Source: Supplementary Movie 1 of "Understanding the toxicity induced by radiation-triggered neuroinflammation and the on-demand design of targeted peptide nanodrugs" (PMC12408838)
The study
The authors use zebrafish, mice and cultured cells to study how ionizing radiation affects the brain, and test a peptide nanodrug. In culture they irradiate BV2 cells, a mouse microglial line, with a caesium-137 gamma source and examine their mitochondria.

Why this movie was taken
It is part of the live-cell super-resolution imaging of mitochondria in irradiated BV2 cells. Red is PK Mito Deep Red, a dye labelling mitochondria and used here to view their internal structure; green is SYBR Green, a dye for double-stranded DNA. Imaging was by structured illumination (Multi-SIM X, 63x oil objective), with the two colours excited in turn. There is one merged panel and no unirradiated control in this file. The printed clock runs from 0.00 to 38.94 s over 60 frames, about 0.66 s apart. Scale bar 5 µm. The dose (15 Gy in the related figure) and the time since irradiation are not stated for this movie.

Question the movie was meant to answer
What do the shape and internal structure of mitochondria, and the DNA signal, look like in living irradiated microglia, and do they change during the recording?

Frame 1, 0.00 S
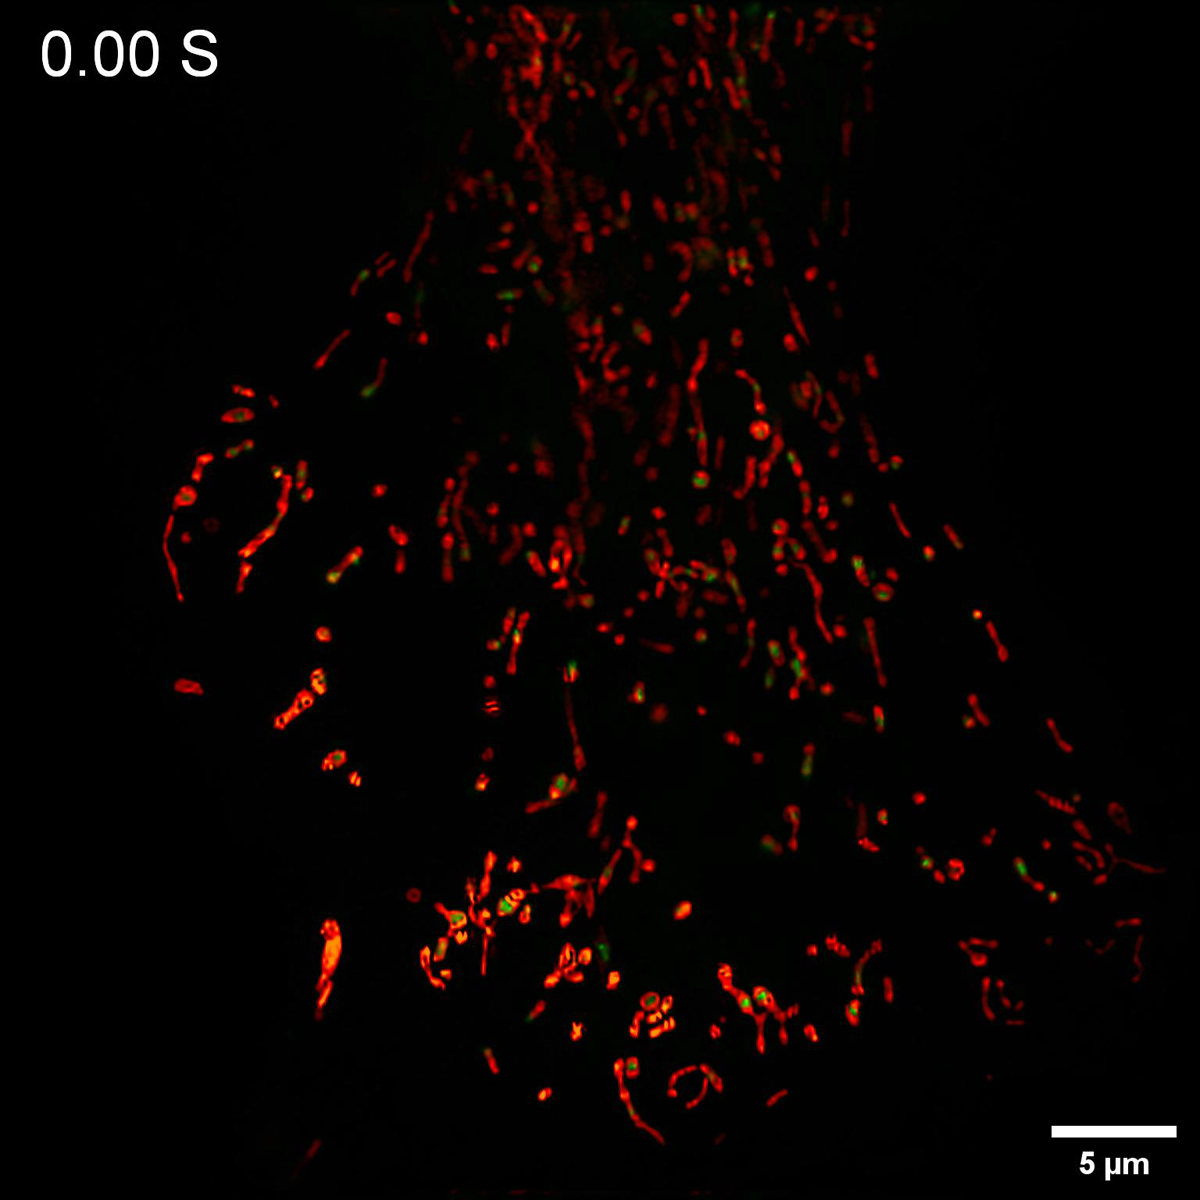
This is part of a living, irradiated BV2 microglial cell, its mitochondria running from a crowded, narrow region into a broad, thin fan of cytoplasm. Mitochondria normally balance fission against fusion and travel along microtubules. Their inner membrane folds into cristae that carry the respiratory chain, and their own DNA sits in the matrix as compact nucleoids. Radiation can damage that DNA and raise oxidant production, so the recording asks whether shape, cristae and nucleoids look disturbed and whether they change within 39 s.

At the start the population is mostly fragmented: short rods and spheres around 1 µm long outnumber tubules of several micrometres, with a few branched or curled forms. Toward the spread edge, PK Mito Deep Red resolves bright rims and cross-bands, probably cristae, so at least some mitochondria keep folded inner membranes. Others are swollen, with a hollow centre often filled by SYBR Green; nucleoids occupy such cristae-free matrix pockets in HeLa cells too (PMC6712041). Only distinct spots count as DNA, because saturated PK Mito signal spills into the DNA display. Most spots lie within or against mitochondria, and no nucleus is recognisable here. One conspicuous spot near the leading edge looks isolated but sits inside a dim, spindle-shaped mitochondrion about 2 µm long, so weak PK Mito label need not mean released DNA. Fragmentation and swelling fit radiation stress, but without an unirradiated control the cause stays open.

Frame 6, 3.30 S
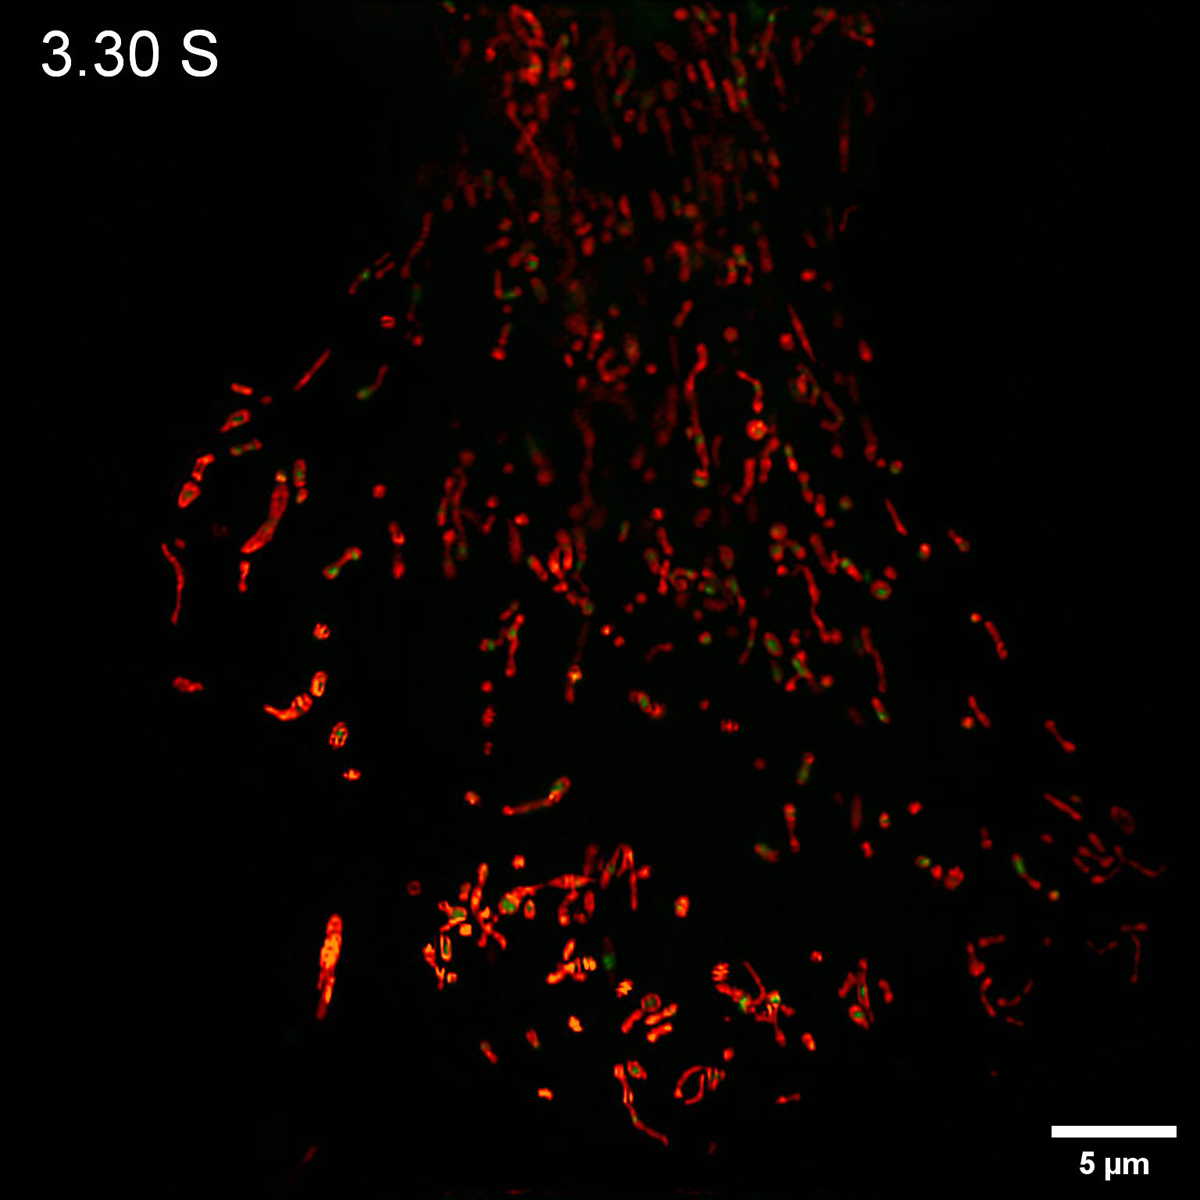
The irradiated cell now loses the form of one mitochondrion within seconds: on the lateral flank, a thin, bright tubule starts to swell. It stays about 0.33 µm wide until 2.0 s, then averages about 0.5 µm by 3.3 s while shortening from about 3.7 to 3.3 µm, and its interior pales. So sudden a change suggests water entering the matrix, probably through a leakier inner membrane; radiation injury, spontaneous failure or illumination damage could all cause it.

Other mitochondria are transported. In the central fan, a tubule draws its tail about 2.7 µm toward the crowded region in 3.3 s while a bright bead beside it stays nearly still and a faint thread appears beyond. That speed, near 0.8 µm/s, suits motors on microtubules. Nearby, a thin rod first lies across a swollen, DNA-positive mitochondrion, its tip showing on the far side, then slides about 1 µm outward until the two appear joined end to end. At the lateral margin, a long filament separates from a rounded neighbour and moves about 1 µm away, by fission or simple parting. Near the leading edge, a curled mitochondrion tightens into a more closed loop.

Cristae-like bands persist, and the apparently isolated DNA spot keeps its faint mitochondrial outline.

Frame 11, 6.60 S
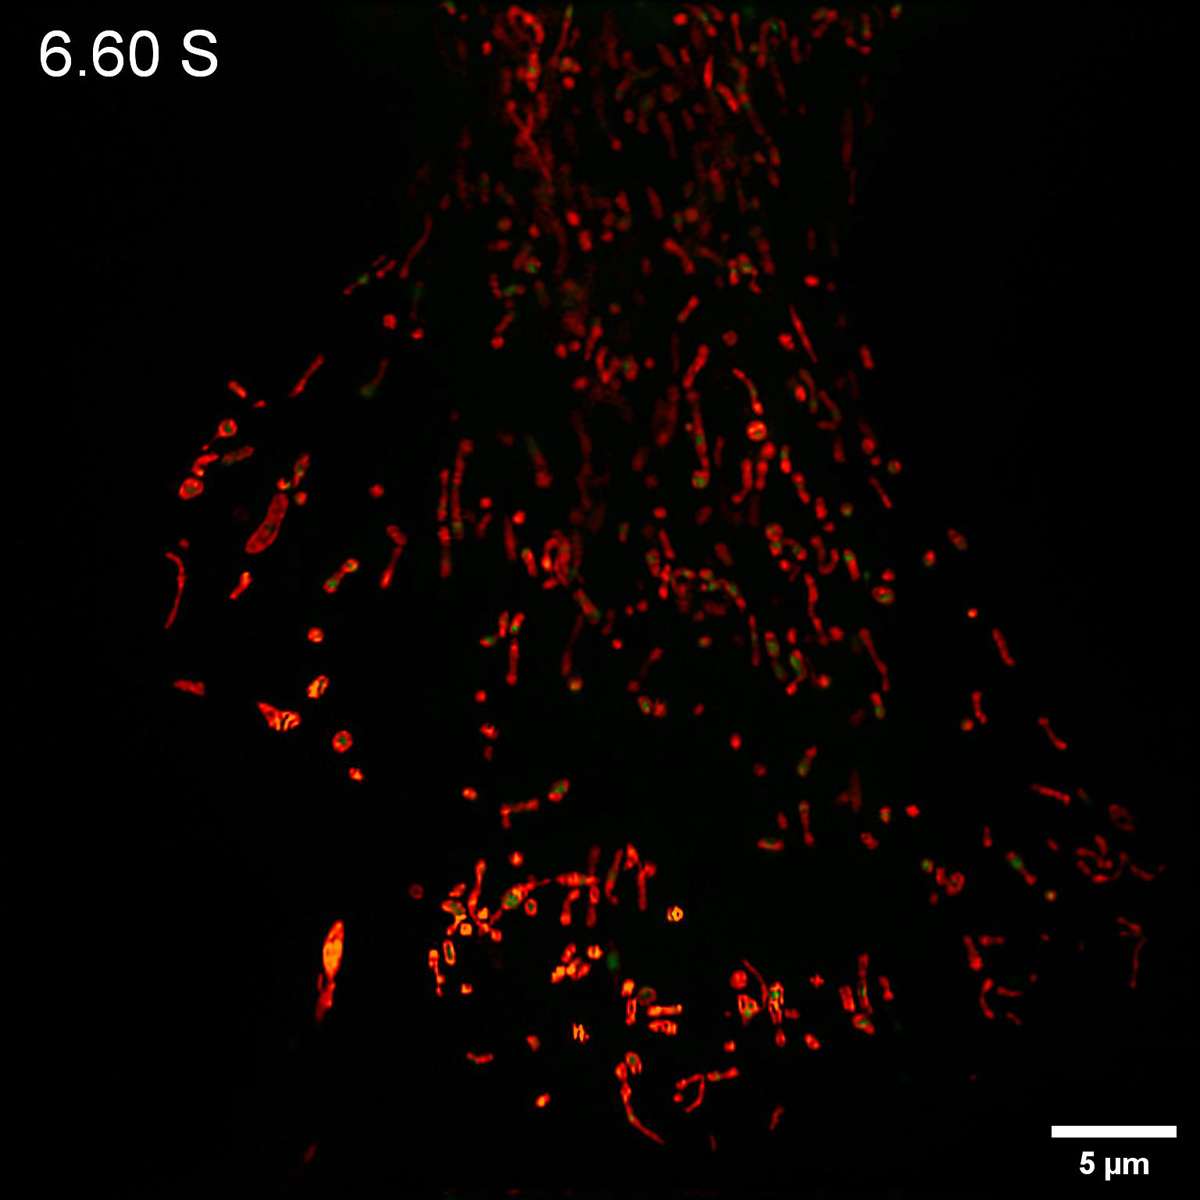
The swelling mitochondrion on the irradiated cell's lateral flank reaches about 0.6 µm wide by 5.3 s, nearly double its starting width, and about 3 µm long. Its interior becomes pale inside a thin outline with only patchy internal bands, as expected if the matrix expands and cristae are stretched apart or disrupted. Neighbours less than 2 µm away stay narrow and bright, so this is the failure of single organelles rather than a shift in focus.

The thin rod and the swollen, DNA-positive mitochondrion part by about 5.3 s, and the rod bends into a hook. Because the rod had been lying across its partner, with a tip on each side, this is better read as two mitochondria sliding apart than as fission. Faint, diffuse SYBR Green along the rod also argues against a DNA-free daughter.

Also on the lateral side, a curved mitochondrion gathers into a compact, banded body and parts from its oval neighbour. The two may only have been touching. Its cross-bands survive, so contraction does not require loss of cristae.

The loop near the leading edge opens and extends an arm, so its earlier closure was reversible. The diffuse DNA spot there remains inside its dim spindle, favouring mitochondrial DNA in a weakly labelled organelle over release.

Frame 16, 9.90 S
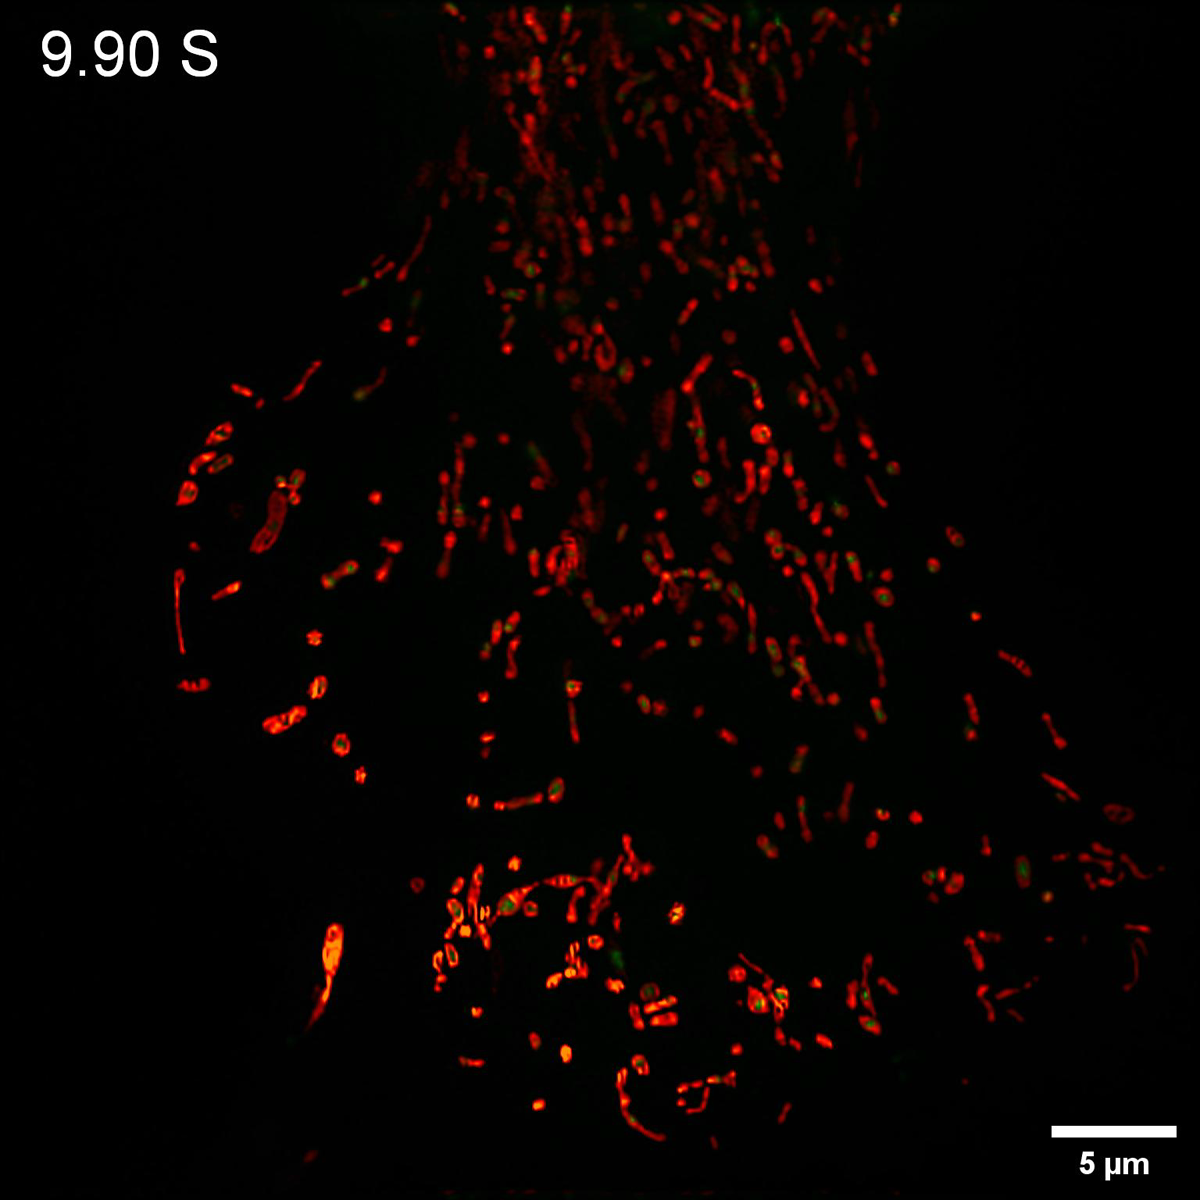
The irradiated cell is still moving mitochondrial material in both directions. In the central fan, the beaded tubule reverses polarity: its bead stays nearly still while the thread toward the crowded region retreats, and from about 8.6 s a tail grows toward the leading edge, reaching roughly 2 µm by 9.9 s. That pace, about 1 µm/s, again suits microtubule motors. The thread runs past the side of the bead before emerging beyond it, and the two lengths add up to a roughly constant 3 µm, so a separate rod sliding past a round mitochondrion is at least as likely as one membrane flowing through a tethered bead.

Nearer the edge, separate rods converge on a branched chain. Fusion is possible, but overlap would look the same without evidence of shared contents.

On the opposite flank, a DNA-positive mitochondrion draws in its narrow end and becomes an oval, its PK Mito outline dim but its SYBR Green still central, so rounding need not expel DNA. The swollen lateral tubule stays about 0.6 µm wide and keeps paling, so its change is not reversing. Cristae-like bands persist elsewhere, and the diffuse DNA spot barely moves inside its dim spindle.

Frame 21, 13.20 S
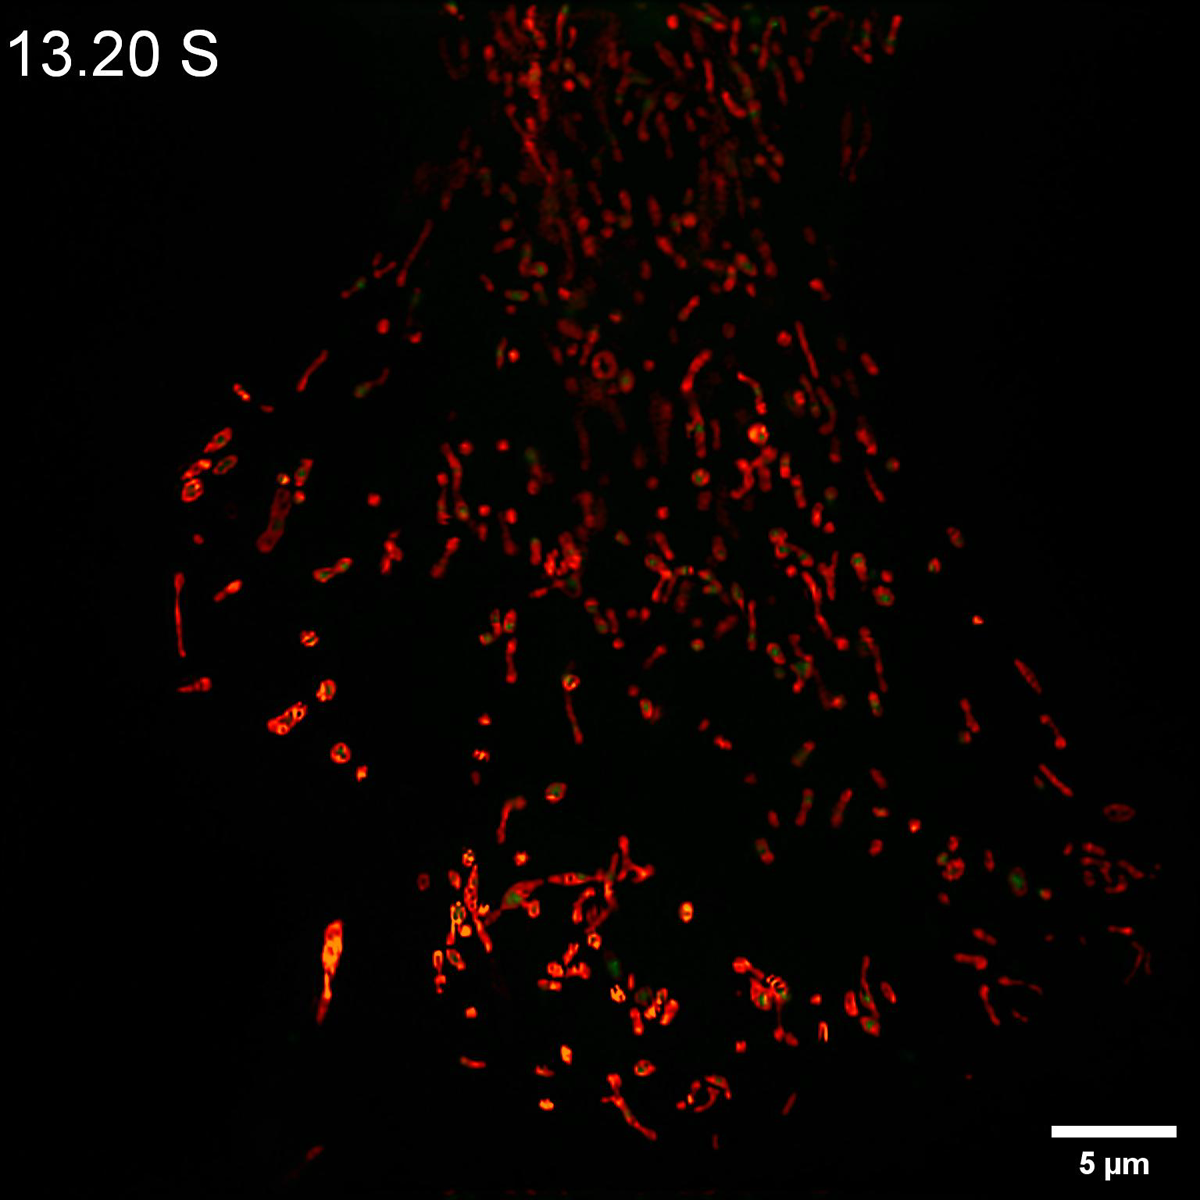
The irradiated cell's swollen lateral tubule is now losing its PK Mito Deep Red: its total signal falls by about a third during these 3.3 s, while neighbouring mitochondria stay bright and sharp. Because this dye accumulates according to inner-membrane potential (PMC8161535), depolarisation is the leading explanation, though damage to the membrane holding the dye could do the same.

In the central fan, the hooked rod almost touches the DNA-positive mitochondrion at first, then swings away and bends. By 13.2 s slightly under 1 µm separates them, and SYBR Green stays in the rounded partner. They move as independent organelles, as expected for two that had merely crossed.

The beaded tubule keeps its edge-directed tail near 2 µm, so its rapid extension has slowed. Near the leading edge, the curled mitochondrion closes into a loop again. In the crowded region, a curled mitochondrion shows a clearer ring, which may be a hook closing or turning.

Across the cell, the brightest SYBR Green spots have lost about a third of their starting signal, probably mainly through bleaching rather than loss of DNA. Cross-bands persist in the branched chain; brief stripes on fast-moving mitochondria are weaker evidence, because movement during structured-illumination capture can create them.

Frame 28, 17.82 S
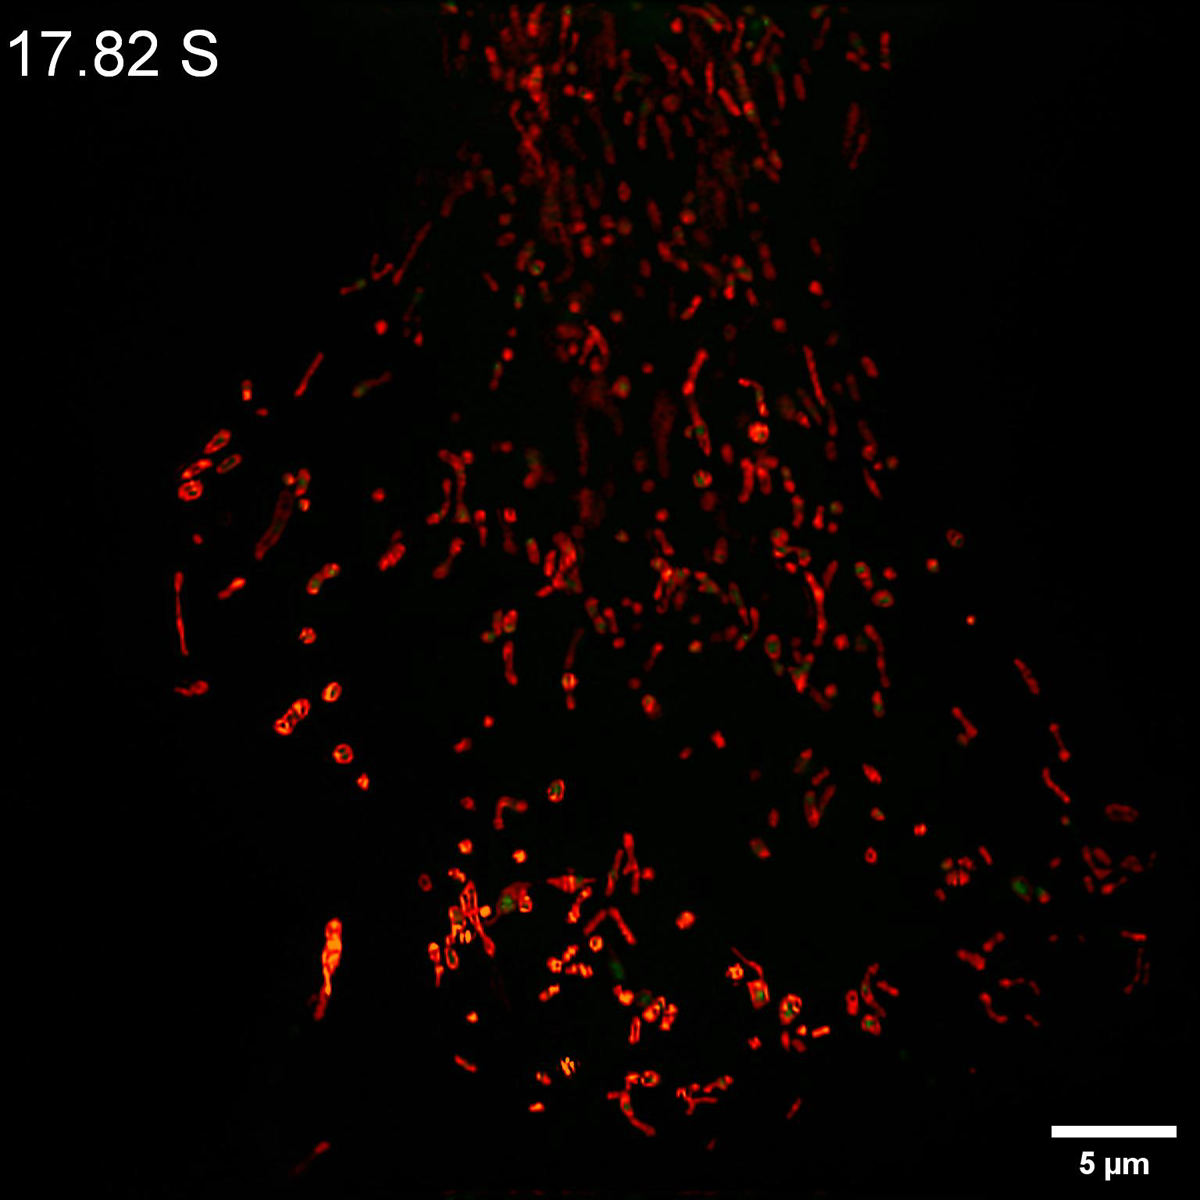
The irradiated cell's beaded tubule switches direction again. Its edge-directed tail first reaches about 2.9 µm at 13.9 s, then shortens to about 1 µm by 17.2 s while a thread reappears on the side facing the crowded region. The bead hardly moves, and the combined length stays near 3 µm. A rod of fixed length pulled back and forth past a stationary round mitochondrion explains this; one tubule slipping past a tether remains possible. Opposing motors probably drive it.

Near the leading edge, the branched chain comes apart: a V-shaped mitochondrion separates from the forked one, and the spindle-shaped member parts from its DNA-positive neighbour. The earlier convergence was therefore probably contact rather than lasting fusion, although fission after brief fusion would look similar. A nearby cluster also resolves into separate bodies, at least two with SYBR Green signal.

The swollen lateral tubule now holds only about a third of its peak PK Mito signal. Its outline persists, so the organelle has not burst apart; it has lost dye, probably with its membrane potential. The ring in the crowded region opens back into a hook. The thin rod and the DNA-positive mitochondrion it once crossed stay apart, and the diffuse DNA spot stays within its dim outline.

